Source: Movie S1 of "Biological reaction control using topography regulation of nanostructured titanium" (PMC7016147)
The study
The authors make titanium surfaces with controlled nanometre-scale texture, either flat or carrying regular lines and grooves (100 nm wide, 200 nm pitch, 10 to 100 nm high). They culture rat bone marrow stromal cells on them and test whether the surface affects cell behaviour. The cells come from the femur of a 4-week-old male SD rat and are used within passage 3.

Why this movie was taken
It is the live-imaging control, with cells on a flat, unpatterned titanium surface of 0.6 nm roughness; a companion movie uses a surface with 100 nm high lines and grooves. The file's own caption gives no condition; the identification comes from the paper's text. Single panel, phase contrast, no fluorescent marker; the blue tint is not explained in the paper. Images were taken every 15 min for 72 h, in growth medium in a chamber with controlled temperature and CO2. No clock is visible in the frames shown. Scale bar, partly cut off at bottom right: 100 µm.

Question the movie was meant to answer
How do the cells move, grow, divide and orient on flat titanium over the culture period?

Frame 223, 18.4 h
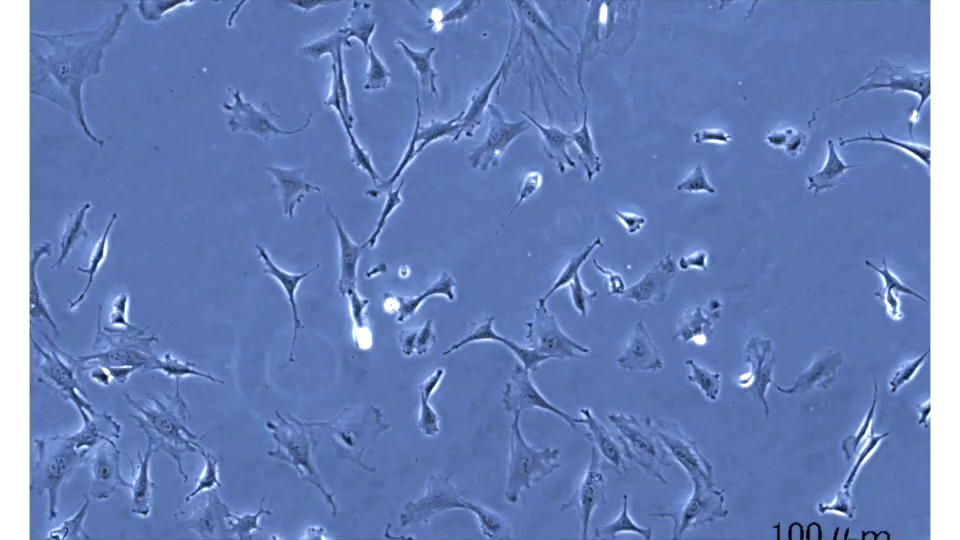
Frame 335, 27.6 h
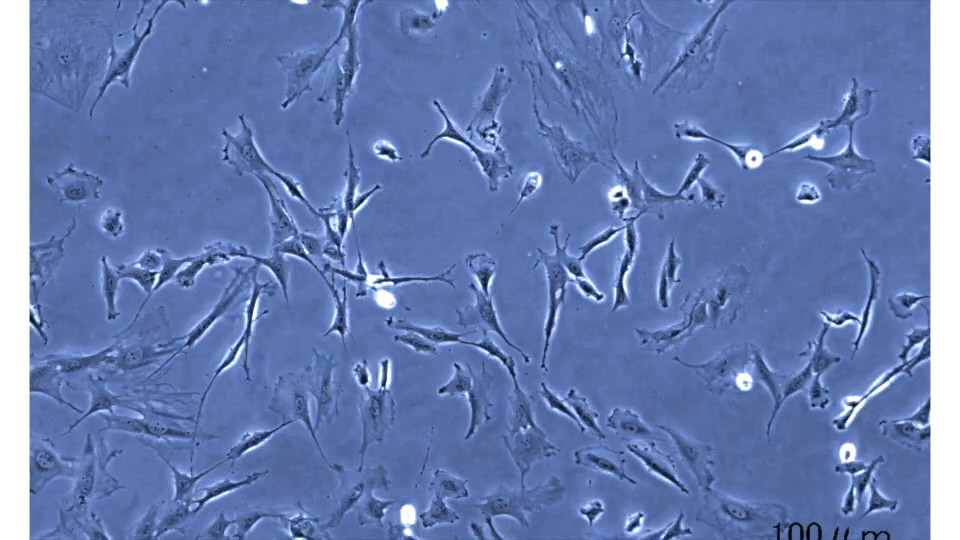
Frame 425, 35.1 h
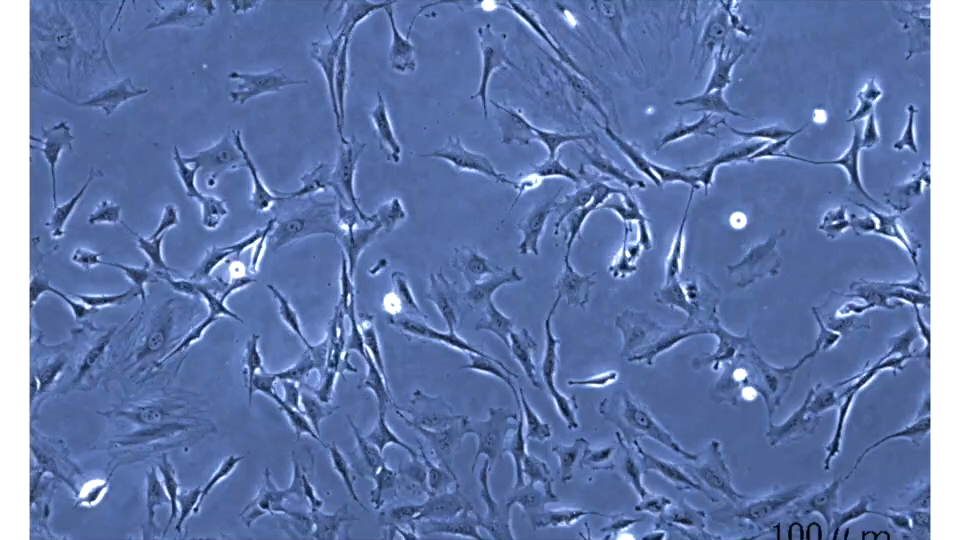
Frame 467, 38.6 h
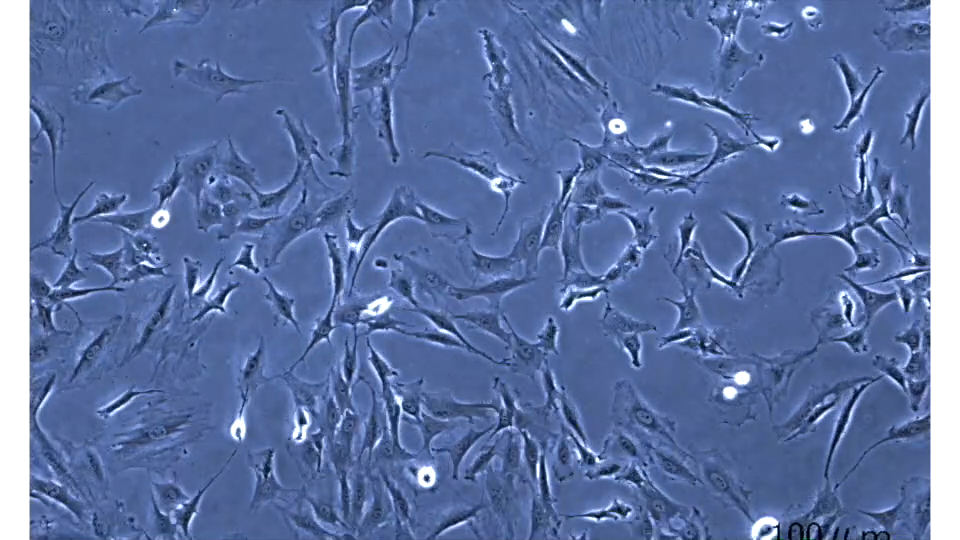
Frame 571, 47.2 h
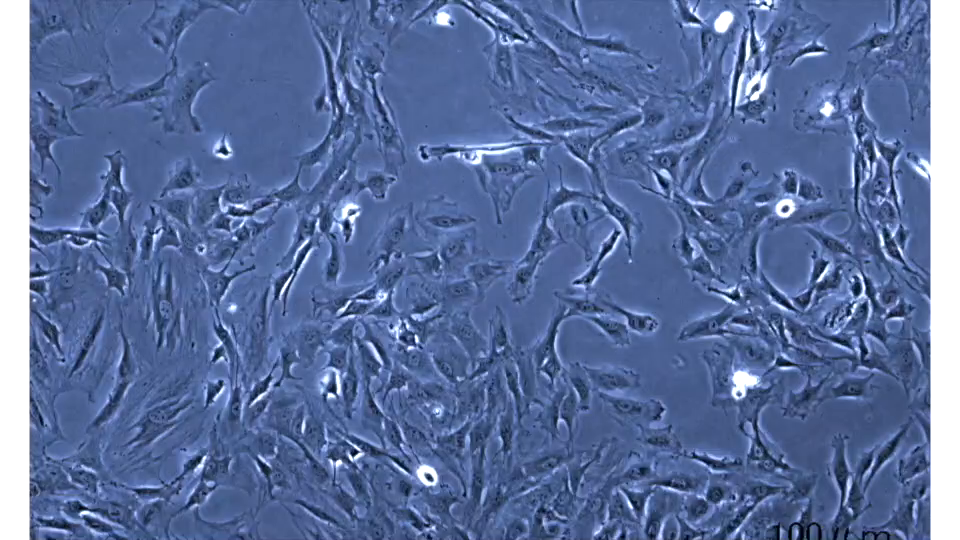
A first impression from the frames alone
One non-spreading sphere becomes two-lobed, then two spheres, then a three-part clump: dying cells accumulating, or a loosely attached cell type proliferating on the stroma?. Seen: a small, poorly spread cell lies against a larger spread cell from about 14.4-16.4 h and is a bright sphere on its flank by 20.5 h. It is single at 24.7 and 27.6 h, elongated at 28.8 h, and two separate spheres are present at 30.8 h. A third body is there by about 41 h, and the clump persists to 72 h. The notes read these bodies as dying or loosely attached and do not connect one to two. Established knowledge: early-passage marrow cultures can retain haematopoietic cells or macrophages that live and divide on stromal cells without spreading like fibroblasts. Inference: the first increase could be a division without spreading. Capture of floating dead cells or break-up of an apoptotic cell would look similar.

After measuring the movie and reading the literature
A round, unspread marrow cell divides repeatedly
In one case, a small bright ball beside flat bone-marrow cells, easily taken for a dead cell, split evenly in two without flattening, and both halves probably split again about 11 hours later, so it was very likely a living, loosely attached cell of unknown type.

What cannot be tested here comes first: there is no nuclear dye, death stain or lineage marker, so viability and cell type are inferred. The claim rests on one lineage in one movie; none was found in Movie S2.

Bright balls on a monolayer are usually read as dead cells or brief mitotic rounding. This one behaves like neither. It is followed from about 4 h as a small, motile, poorly spread cell, settles against a flat stromal cell at about 14 h, and is a sphere at 20.4 h. Its bright area rises from about 138 to 226 px2 by 25 h, then stays near 200; the lack of late growth speaks against a simple growth story. At 28.8 h it elongates, and at 29.3 h it is two near-equal spheres (123 and 140 px2). No other body lies within 90 px in the consecutive images of the split.

The daughters do not flatten. About 11 h later the lower one becomes two-lobed (39.7 h); the upper elongates, and by 41.2 h one 114 px2 sphere leaves a 345 px2 group. This sums to about four bodies rather than the first reader's three, but the fourth is never cleanly outlined, so the second round is probable only. After about 46 h the group is ragged and its fate, including death, is unreadable.

Controls from the same movie support a division without spreading. Of 97 newly rounded bodies, only 9 had a bright body within 30 px an hour later; of 14 sampled, 12 had lost the sphere within about an hour, most leaving visibly flat daughters, and the other two were one long-lived, non-dividing body. That test counts a body that moves over 30 px as gone. A dying cell breaks into unequal shrinking pieces, and another bright body neither grows nor splits.

Identity is open. A retained haematopoietic cell fits the small size, weak adhesion and early passage; contaminants are common in early mouse cultures but few in passage-3 rat cells. A stromal cell that failed to re-spread remains a real rival.

The paper does not report this. Fig. 6 stops at 15 h in another part of the field; Figs 3-5 show counts, alignment and spread cells. Dividing marrow precursors on stroma have been filmed before. What remains is a caution from one case: a persistent bright sphere in such a culture is not necessarily dying.

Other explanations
(1) Stromal-lineage cell that failed to re-spread: about 0.35-0.4 for identity. For: weakly spread and elongated at 4.5-19 h, like other small refractile cells in this field; a probable bright-pair origin on a flat cell. Against: only 9 of 97 rounding events left a bright body nearby after 1 h, while this line stays round over 20 h. Not excluded.
(2) Break-up of an apoptotic cell: about 0.05. Against: near-equal products, lasting over 10 h without shrinking, second increase; the real break-up in this movie gives unequal shrinking fragments.
(3) Capture of floating bodies: about 0.05 for the first event, about 0.2 for part of the second. Against: no incoming body in frames 341-353, the waist, and halved sphere area. A vertical landing between images is not strictly excluded.
(4) Two stacked cells sliding apart: about 0.03. Against: a single outline for 8 h.
(5) Focus or display artefact: about 0.01; saturation affects areas, not the number of bodies at the first split.

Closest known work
Nearest opened: PMC5781326, time-lapse of sorted mouse Evi1-GFP haematopoietic precursors dividing in culture, also on OP9 stroma. Same: marrow cells dividing on stroma in real time. Differs: sorted, marked, mouse. Left as new: only that one unsorted, unspread lineage in a rat marrow stromal culture on titanium can be seen to divide, where it would pass for dead.
PMC4549076 (opened): mouse passage-1 cultures over 50% CD45+, falling with passage; flow cytometry, no lineage.
PMC5924976 (opened): mouse P2 positive for CD11b/CD45, convex round cells before P2; snapshots.
PMC4989133 (opened): SD rat P3, CD45 4.0%, CD11b/c 4.3%; macrophages at P0. Speaks against abundant contaminants.
PMC6357407 (opened): plastic-adherent haematopoietic progenitors contaminate mouse cultures.
PMC6447157 (opened): 15-min lineage tracing of marrow stromal colonies; passages read do not describe round non-spreading lineages.
PMC6323497 (opened): splenic stroma supports non-adherent myeloid cells; no lineage imaging.
PMC2275930 (not opened, abstract only): rat lymphoid cells generated on mouse marrow stroma.

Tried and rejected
Apoptotic break-up (near-equal lasting products; in-movie control of real break-up). Arrival from outside at the first split (no blob within 90 px in frames 341-353). "Three-part clump": area favours four, though the fourth is not cleanly outlined. A division at 16-17.5 h: the two parallel bars are the edges of one lens-shaped cell that rounds into one sphere. Other persistent spheres as repeats: none proven. Clump at the end of Movie S2: one cell rounding up in the last frames. Counting cells after 46 h: not possible. Absolute size in micrometres: not used, the scale bar is cut off.

